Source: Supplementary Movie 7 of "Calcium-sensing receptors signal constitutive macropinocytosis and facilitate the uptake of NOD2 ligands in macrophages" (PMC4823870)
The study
The authors work mainly with primary human macrophages grown from blood monocytes. These cells take up large gulps of surrounding fluid (macropinocytosis) even without growth factor stimulation. The authors ask what starts this uptake, and test whether extracellular calcium, the calcium-sensing receptor CaSR and downstream signals play a part.

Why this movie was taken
It tests a drug, NPS2143 (10 µM), a selective antagonist of CaSR, added immediately before imaging began. A companion movie shows resting cells without the drug. The macrophages were transfected with PBD(Pak)-YFP, a fluorescent biosensor that binds the active, GTP-bound forms of Rac1 and Cdc42, two small GTPases thought to drive the actin remodelling needed for macropinocytosis. The single grey channel is the YFP signal: brighter means more biosensor at that place. Live spinning disc confocal imaging in calcium-containing medium, one image every 15 s for 5 min (21 frames). One panel, no printed clock or scale bar; scale not given.

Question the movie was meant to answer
After the CaSR antagonist is added, does the distribution of the active Rac1/Cdc42 biosensor or the shape of the cell surface change or stay the same over time?

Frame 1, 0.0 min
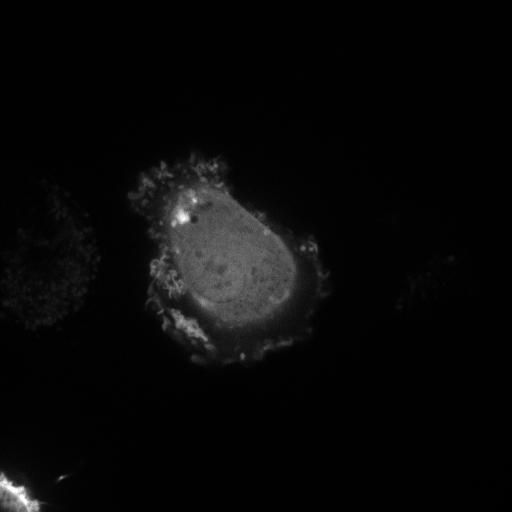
This human macrophage is at its resting baseline, still carrying ruffles: the image is identical to the last one of the untreated companion series, so it shows this same cell before any visible response to the antagonist. Without any growth factor, these cells are known to keep raising actin-driven sheets that fold over, fuse and trap gulps of fluid as macropinosomes. Rac1 and Cdc42, when GTP-bound, are thought to drive that actin assembly, and PBD(Pak)-YFP gathers where they are active. In other work CaSR is reported to start this ruffling on sensing extracellular calcium (PMC6176211), so NPS2143 should dampen it. The baseline is not steady, though: probe along the ruffled flank had already fallen by more than half over the preceding five minutes.

The biosensor marks curled, frilly folds around much of the cell margin, densest at one end and along one flank. The dark gap between these folds and the cell body probably arises because the optical section cuts ruffles standing up from a thin lamella lying below the plane. The even signal through cytoplasm and nucleus, where dark patches are probably nucleoli, is probably mostly unbound probe. An intense cluster beside a round, probe-excluding vacuole could be active GTPase on internal membranes, or simply accumulated probe. That vacuole was there throughout the resting series, so it is not a fresh gulp.

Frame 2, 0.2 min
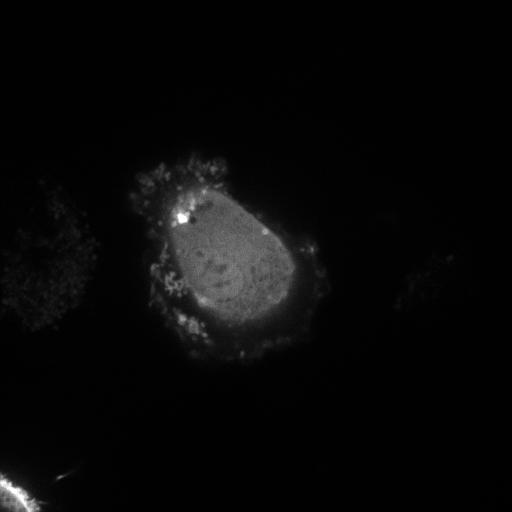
The macrophage abruptly loses probe from its outer folds while the rest of the cell changes little. Along the ruffled flank a broad frilly sheet gives way to a few rounded, probe-bright knobs, and signal there drops by about a quarter; the thin margin opposite the ruffled end loses about a third. The curled folds above the knobs also dim and change shape but persist. In the untreated companion series these same regions were already dimming, but by only about 6% per frame, so the loss sharpens at about the time the antagonist was added. Local loss of active Rac1/Cdc42 would let folds collapse in this way. The body signal rises slightly and both neighbours change by less than 5%, so bleaching cannot explain it. A local focus shift or the disturbance of adding drug could contribute, because the cell body's edge draws in slightly as the margin dims, and the real gap between these two images may exceed 15 s.

The cluster beside the vacuole has become more compact and brighter, and the vacuole stays in place, so both are probably lasting internal structures. On the smoother flank, a small probe-bright spot just inside the edge is now clearer; it could be a vesicle, but no closing cup was seen.

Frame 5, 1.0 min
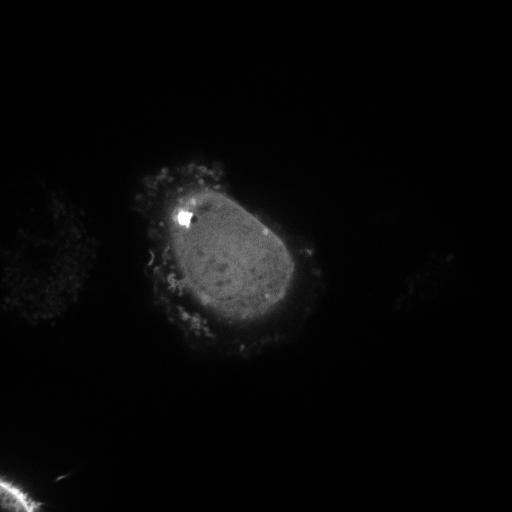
The macrophage's surface folds are now mostly fading in place rather than being rebuilt. The curled patch and knobs on the ruffled flank keep their positions while losing a further quarter to a third of their probe signal and breaking into smaller dots, and the frilled end becomes more punctate. Membrane remodelling is not fully arrested, because a thin new strand appears outside that flank and bends into an arc within about 15 s. It could be a small ruffle edge, but no cup closes.

Falling Rac1/Cdc42 activity would release the probe and leave folds without fresh actin assembly, as expected if CaSR signalling sustains them. The faint neighbour also dims, by about 15%, so some bleaching is possible, but its fine texture stays as sharp as before and the central body's signal holds up, which speaks against a large focus shift across the field or bleaching as the main cause.

Meanwhile the cluster beside the vacuole grows larger and brighter as the haze and small spots around it thin out. Probe-bearing membranes are probably gathering there, although out-of-plane material could be entering the section. Similar clusters flared and faded here in the resting series, so this need not be a drug response. The vacuole barely changes, giving no sign of fluid uptake.

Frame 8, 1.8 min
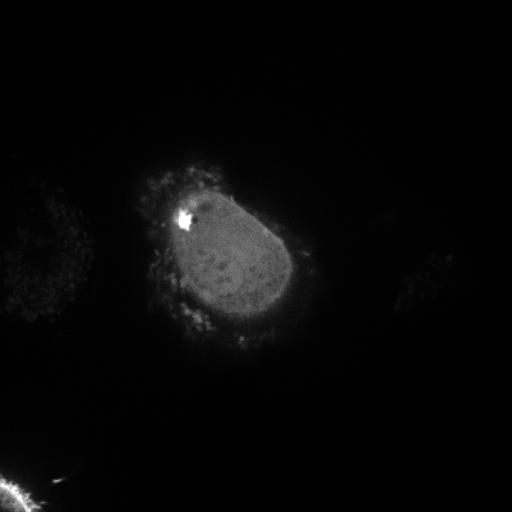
The macrophage keeps losing its ruffles by slow decay, with little replacement. The new arc outside the ruffled flank fails to close into a cup: it kinks, then splits into short, faint strands. The curled patch beside it loses its loops and dims, while the knobs farther along and the frilled end hold their places but soften. Weaker Rac1/Cdc42 signalling could starve these folds of new actin, though focus drift remains possible because the body's far edge again draws in slightly. The surface is not inert, since a small spike appears on the smooth flank and persists.

The vesicle-like spot inside that flank fades without enlarging, having probably shed probe or left the section. The bright cluster only changes outline and the vacuole stays the same size, so no macropinosome visibly forms or grows.

The bright neighbour received the drug too, yet still has a strong, frilly probe-rich margin, so any response is not uniform.

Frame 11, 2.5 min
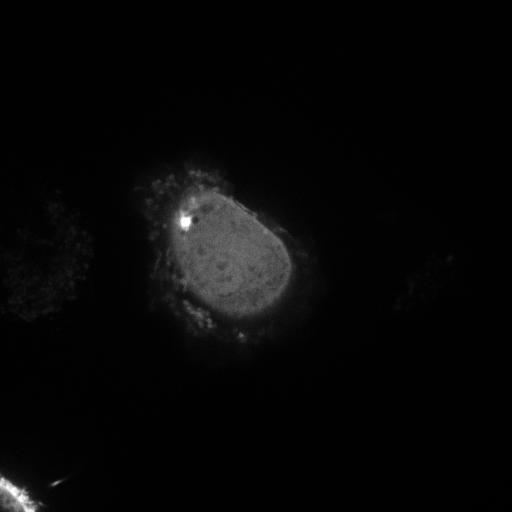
The macrophage still makes new surface folds, but now on its previously smooth flank and only as thin, low ones. Near the earlier spike, small projections appear and by 2.2 min have become fine strands that lie along the cell edge and lengthen, with another faint strand farther along. These are probably shallow ruffles seen edge-on, so some actin assembly survives the antagonist. They carry little probe, and none curls into a closed cup.

Elsewhere the old folds mostly persist rather than being replaced. The knobs and frilled end keep their places as dimmer beads, and the split arc straightens into a faint line. A ruffle remnant beyond the smooth flank fades nearly away, whereas a small bright point beyond the end opposite the frills persists and is slightly brighter, so loss of probe is not equal everywhere. This slow turnover fits weakened Rac1/Cdc42 drive without complete loss.

The bright cluster now shrinks steadily while the vacuole stays unchanged, so its earlier enlargement was not lasting accumulation. Its membranes may be dispersing or leaving the optical section. Shifting dark patches in the body, some of them probably nucleoli, make some focus drift plausible.

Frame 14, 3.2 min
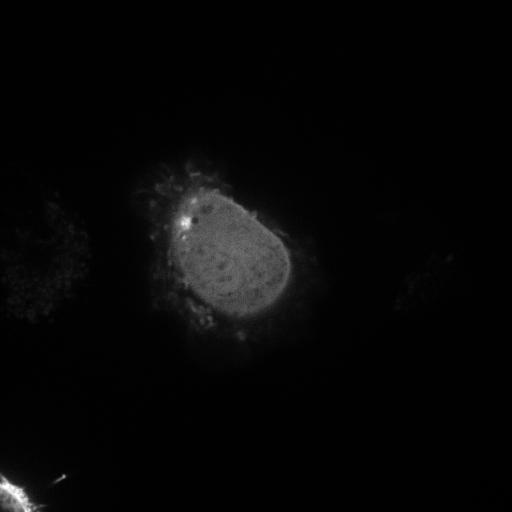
The macrophage's newest folds prove short-lived, while its frilled end is still rearranging. On the smooth flank, the longer strand near the old spike shortens and gathers into a small bump by 3.0 min that persists, so that low ruffle has not built a cup. The split arc on the ruffled flank has nearly vanished, the knobs beside it keep dimming, and the bright point beyond the opposite end now begins to fade. At the frilled end, beads give way to fainter streaks reaching slightly farther out, with one short bright edge, so membrane there is still being reshaped. Weak Rac1/Cdc42 drive that starts folds but cannot sustain them would fit, though a focus shift could also expose different parts of these ruffles.

Inside, the bright cluster loosens and dims as small probe-bearing spots sharpen on either side, one looking ring-like. Its membranes may be breaking up into vesicles, but no spot is seen budding off or arriving from the surface, and the vacuole is unchanged.

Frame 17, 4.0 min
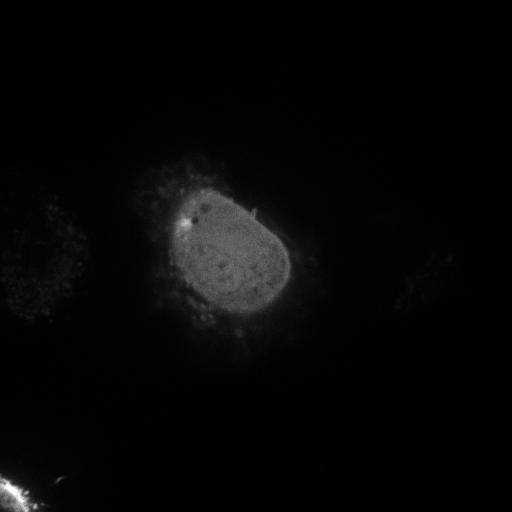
The macrophage can still push out membrane locally, even as its older ruffles decay. On the smooth flank, the small bump lengthens over successive frames into a narrow, upright projection that looks double by 4.0 min, probably through local actin assembly. It carries little probe and forms no cup, so it offers no route for a fluid gulp.

Elsewhere, the frilled end loses its bright edge and fades to diffuse streaks, while the knobs shrink to faint dots. Falling Rac1/Cdc42 activity remains plausible, but the body's far edge draws in again, so a focus shift may contribute.

The internal cluster dims and its flanking spots fade, which weakens the idea that it was breaking into lasting vesicles. A second probe-excluding patch beyond the unchanged vacuole becomes rounder and clearer. It could be a vacuole entering the section, since it was already faintly present and no surface cup fed it.

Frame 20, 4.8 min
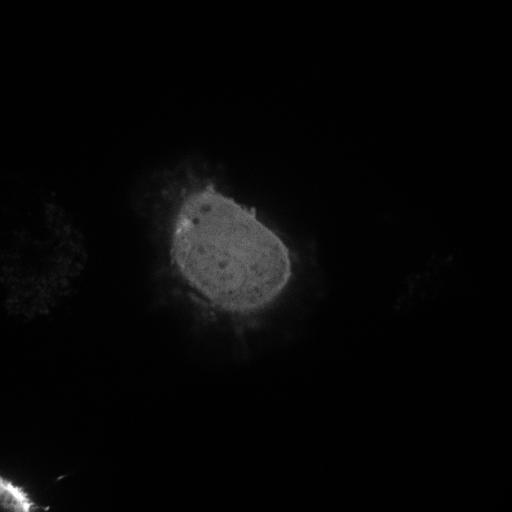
The macrophage ends this interval with almost none of its original broad ruffles, yet its surface still forms short projections and it has not pulled in its thin skirt. The knobs on the ruffled flank dim to faint smears beside a narrow straight ridge, set off from the body by a thin dark cleft, and the frilled end thins to haze. A faint lamella still covers nearly the same area, with a weak radial streak beyond the end opposite the frills, so upstanding folds were lost without retraction of the cell's footprint. Meanwhile a small point rises at the frilled end by 4.5 min and enlarges, and a second bump appears beside the upright projection, which shortens and blunts. Residual actin assembly probably makes these, but they carry little probe and none broadens into a cup. This fits Rac1/Cdc42 activity too weak to build large folds.

A rising optical section could also contribute: low peripheral folds fade while the body's edge looks rougher and several dark internal patches sharpen. The second vacuole-like patch persists without clear growth, so it need not be new fluid uptake. The internal cluster stretches toward the cell edge and dims, without visible vesicle release. The bright neighbour keeps its probe-rich, spiky margin, so the antagonist has not silenced every cell.

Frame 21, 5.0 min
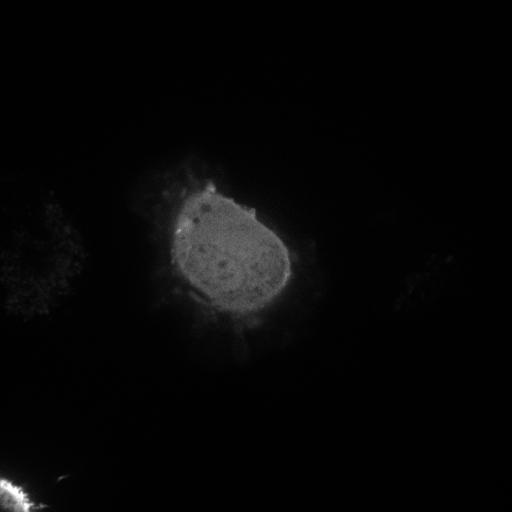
The macrophage ends the movie still able to build small protrusions, but with no return of its broad ruffles. The point at the formerly frilled end swells within 15 s into a rounded knob about half again as bright as the cell body. Local Rac1/Cdc42 activity could be driving it, although bunched membrane would also concentrate signal. On the smooth flank, the paired projections draw together into one blunt bump, and neither site forms a cup.

The internal cluster fades to a weak haze beside one compact spot near the cell edge; its membranes may have dispersed or left the section. Both vacuole-like patches stay about the same size.

Over five minutes, large folds decayed without comparable replacement and no macropinosome visibly formed, consistent with CaSR supporting ruffling. Probe signal along the ruffled flank fell by nearly 80% while the body lost under 10%. The untreated companion series, which shows this same cell just before, keeps the conclusion tentative: the same region had already lost more than half its signal at rest. What coincides with the drug is the abrupt drop at the start, and the bright neighbour kept its probe-rich margin.

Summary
Human macrophages take up fluid by raising actin-rich membrane folds that can close into macropinosomes. GTP-bound Rac1 and Cdc42 are thought to drive this, and PBD(Pak)-YFP gathers where they are active. The study asks whether CaSR sustains the process.

At 0.0 min the central macrophage had probe-rich, curled folds around much of its margin; this image is also the last of the untreated companion series, so it is the cell's own baseline. By 0.2 min the outer folds had abruptly lost a quarter to a third of their signal, and by 1.0 min they had broken into dots, mostly in place. A new arc near the ruffled flank appeared around 0.8 to 1.0 min but split by 1.8 min without closing. From about 2.0 min the smooth flank made thin strands; one gathered into a bump by 3.0 min, which grew into a narrow projection by 4.0 min. By 5.0 min only haze and a faint ridge remained of the broad folds, alongside a blunt bump and a small probe-rich knob, while the thin lamella still covered nearly the same area. The internal cluster brightened by 1.0 min, then dispersed or left the optical section. No macropinosome visibly formed. The bright neighbour kept its probe-rich, spiky margin.

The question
In the central cell, both the biosensor distribution and the surface shape changed: probe-rich folds at 0.0 min were fragmented by 1.0 min, sparser at 2.5 min and nearly gone by 5.0 min. Probe along the ruffled flank fell by nearly 80% while the body lost under 10%, which argues against bleaching as the main cause. Small protrusions continued, so surface activity was reduced, not abolished.

The companion shows the same cell over the preceding five minutes. There its folds were larger and sharper, but the ruffled flank was already fading, losing more than half its signal at about 6% per frame near the end. The step between 0.0 and 0.2 min, a loss of about a quarter in that region and faster decay until 1.0 min, is what stands out from that trend and coincides with adding the drug. This fits CaSR supporting Rac1/Cdc42-driven ruffling, as reported elsewhere (PMC6176211), but the movie answers only partly. Part of the later fading may continue the resting decline. A rising focal plane could remove low folds from view, although both neighbours kept their fine detail. Addition of drug without a vehicle control, and the lack of a membrane marker, leave probe loss and loss of folded membrane unseparated.

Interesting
The bright neighbour kept its spiky, probe-rich margin while the central cell lost its folds. Macrophages may differ in CaSR dependence, or high probe expression may alter the response. Confidence is low, with one partly visible cell. Many cells could be scored against CaSR level and YFP brightness.

The central cell's ruffles were already waning before the drug. Constitutive ruffling may come in bouts, or imaging itself may quiet the cell. The earlier decline is clear, its cause is not. Longer untreated series and vehicle additions at the same time point would show how much of the loss is due to the antagonist.

The internal cluster beside the vacuole brightened by 1.0 min, shrank from about 2.2 min and left one compact spot by 5.0 min. Similar clusters flared and faded there in the untreated series, so this cycle is probably independent of the drug. Active GTPase may gather transiently on internal membranes, or the probe may simply aggregate or leave the section. Z-stacks with endosome and Golgi markers, plus a PBD mutant that cannot bind GTPases, would help.

Small protrusions outlasted the broad folds, and the knob at 5.0 min was probe-rich. Short projections may need less Rac1/Cdc42 activity, or a local remnant of it. Confidence is moderate that they formed, low on mechanism. Dual imaging of actin and separate Rac1 and Cdc42 sensors, with a membrane marker to correct for folding, could test this.

